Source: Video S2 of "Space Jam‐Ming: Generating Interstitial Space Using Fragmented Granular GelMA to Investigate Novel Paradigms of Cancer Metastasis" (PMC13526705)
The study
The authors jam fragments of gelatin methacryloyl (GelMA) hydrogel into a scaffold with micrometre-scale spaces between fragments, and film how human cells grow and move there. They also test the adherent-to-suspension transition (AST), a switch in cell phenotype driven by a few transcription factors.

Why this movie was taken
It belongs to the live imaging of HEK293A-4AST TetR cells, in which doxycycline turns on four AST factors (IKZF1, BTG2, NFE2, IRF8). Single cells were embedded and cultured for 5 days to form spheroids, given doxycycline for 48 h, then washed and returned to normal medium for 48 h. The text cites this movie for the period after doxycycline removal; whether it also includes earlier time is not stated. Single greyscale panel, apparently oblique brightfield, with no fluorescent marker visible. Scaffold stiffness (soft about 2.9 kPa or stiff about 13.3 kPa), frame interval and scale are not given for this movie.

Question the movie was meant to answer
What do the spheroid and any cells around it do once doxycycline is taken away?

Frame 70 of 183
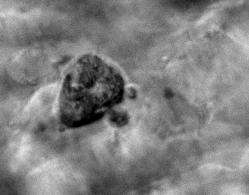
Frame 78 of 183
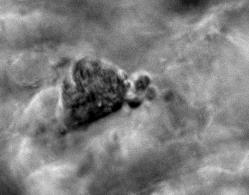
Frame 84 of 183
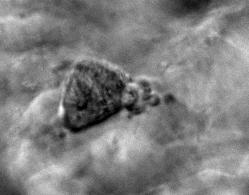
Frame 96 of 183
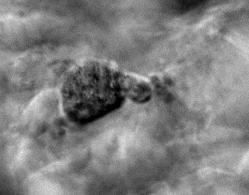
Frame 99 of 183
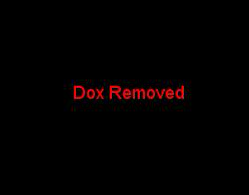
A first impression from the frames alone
Two bodies released in separate recordings stop at almost the same scaffold site. Seen: before washout a small dark body leaves the margin (about 58-63), moves out, and from about 68 to 84 sits at a spot beyond the tip; small bodies later gather round it (89-96). After washout another dark body leaves the tip cluster (about 136-141) and parks at nearly the same place relative to gel landmarks, staying there to 183. The notes treat these as separate events. Inference: scaffold geometry (a pore throat, ledge or narrow gap) may decide where released bodies stop, whatever the doxycycline state. They could be cells caught at a constriction or fragments carried by fluid. It may even be the same body, displaced during the cut and returning. The spheroid's tip also points at this site, so it may be the pocket's outlet.

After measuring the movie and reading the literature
Shed bodies twice lodge at one gel spot
In one movie, one small body before drug washout and one after it came to rest at the same point of the gel, less than a tenth of a body width apart, which suggests that something local in the gel holds them there, although it could be one body returning and nobody has mapped the gel spaces.

Tests that could not be run come first. The claim needs depth, pore shape, cell identity and inert beads, and a single grey plane offers none of them. No source figure could be opened, and the other three movies were inspected by eye but not tracked.

The movie holds two recordings split by a 'Dox Removed' card. In each, one small dark body leaves the spheroid's right-hand tip and settles in the gel. After aligning on distant gel (two regions agree to about 0.4 px), the first rests at y 96.15, x 168.07 and the second at y 96.01, x 168.90, 0.8 px apart, with fitted diameters of 11.2 and 12.6 px. Both move with the gel and not the sensor, and the place is empty before frame 64 and mostly so at 107-137. The last leg of the paths is alike. So the observation is confirmed in the plane: 2 of 2 long stays on the right side share one point.

Why there? The spheroid edge lay 38-46 px away in the first stay and 0.5-20.5 px in the second, so distance from the spheroid does not set the place. No body was detected farther out on that side, although the detector found 297 of 300 bodies planted there. Among right-side bodies away from the site, 0.3% of before/after pairs match within 1 px. This favours a gel feature such as a ledge, a blind end or a sticky point. Nothing is seen to pass through, so 'throat' or 'outlet' is not supported. The cause itself is untested.

Several results go against a strong reading. Bodies came within 5 px at frames 111 and 116 and did not stay; the first body had gone by frame 108; and three places at lower left also held bodies for 54-100 frames, so the site is not unique. The first body may have rejoined the tip cluster during the unseen cut and returned. The size difference argues against this, but weakly. That doxycycline state does not matter rests on one event in each state.

The paper cites this movie for reabsorption of cells near the spheroid after washout. The second body is still outside at the last frame, so reabsorption is incomplete in this field. Uneven pores are acknowledged there. The nearest other paper opened shows that gel packing and pore size govern how far cells leave spheroids; only the single-site detail is left as new. This is one precise example of an expected effect, and of modest interest.

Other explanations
1) Same body twice, about 20-25%. For: A is at the site at frame 96, its fate across the cut is unseen, and bodies hover 5-10 px away at 107-137. Against: B is larger at the site (12.6 vs 11.2 px), but focus or growth could do this and frames are not independent, so it is weak. It would still leave a gel feature drawing it back, with one body instead of two.
2) Coincidence of bodies leaving the same tip beside the same gel, about 10%. For: post hoc, N=2. Against: 0.3% of away-from-site pairs match within 1 px, 5% within 5.5 px.
3) Adhesion to an RGD-bearing gel point or to residue left by A, rather than a constriction: a version of the gel-feature reading, not separable.
4) Sensor mark or fixed gel mark: excluded.
5) B is held by the spheroid tip: for, the tip comes within 0.5-20 px; against, B does not move as the tip advances and retreats, and A rested 38-46 px away.
6) Fluid-carried debris: open; no fluid flow or viability measurement.

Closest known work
Nearest opened: PMC12850067 (opened, passages): cells leaving spheroids in granular hydrogel depend on packing, pore size and gel surfaces; same kind of setting, but population distances. What is left as new is only the single-site detail: one gel point used in both recordings. PMC13526705 (opened): the same movie; shedding and reabsorption reported, not the site. PMC10061822 (opened, passages): reversible detachment of the same HEK293A-4AST cells, no pore scaffold described in what I read. PMC6502825 (not opened, abstract): bacteria transiently trapped in porous media; a distant parallel.

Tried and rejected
The first track of A jumped to tip bodies and was replaced; its backward leg before 63 followed background and was discarded. Sensor mark and gel movement tested and rejected. My earlier chance figures from an assumed fan area are replaced by the measured pair distances. The earlier idea that long stays occur only at this site holds only for the right side: the lower-left places hold bodies longer, and because those bodies seem to persist across the cut they do not test re-use. No notch is evident at the site in medians of frames 2-57. Not run: tracking in S1, S3 and S4.

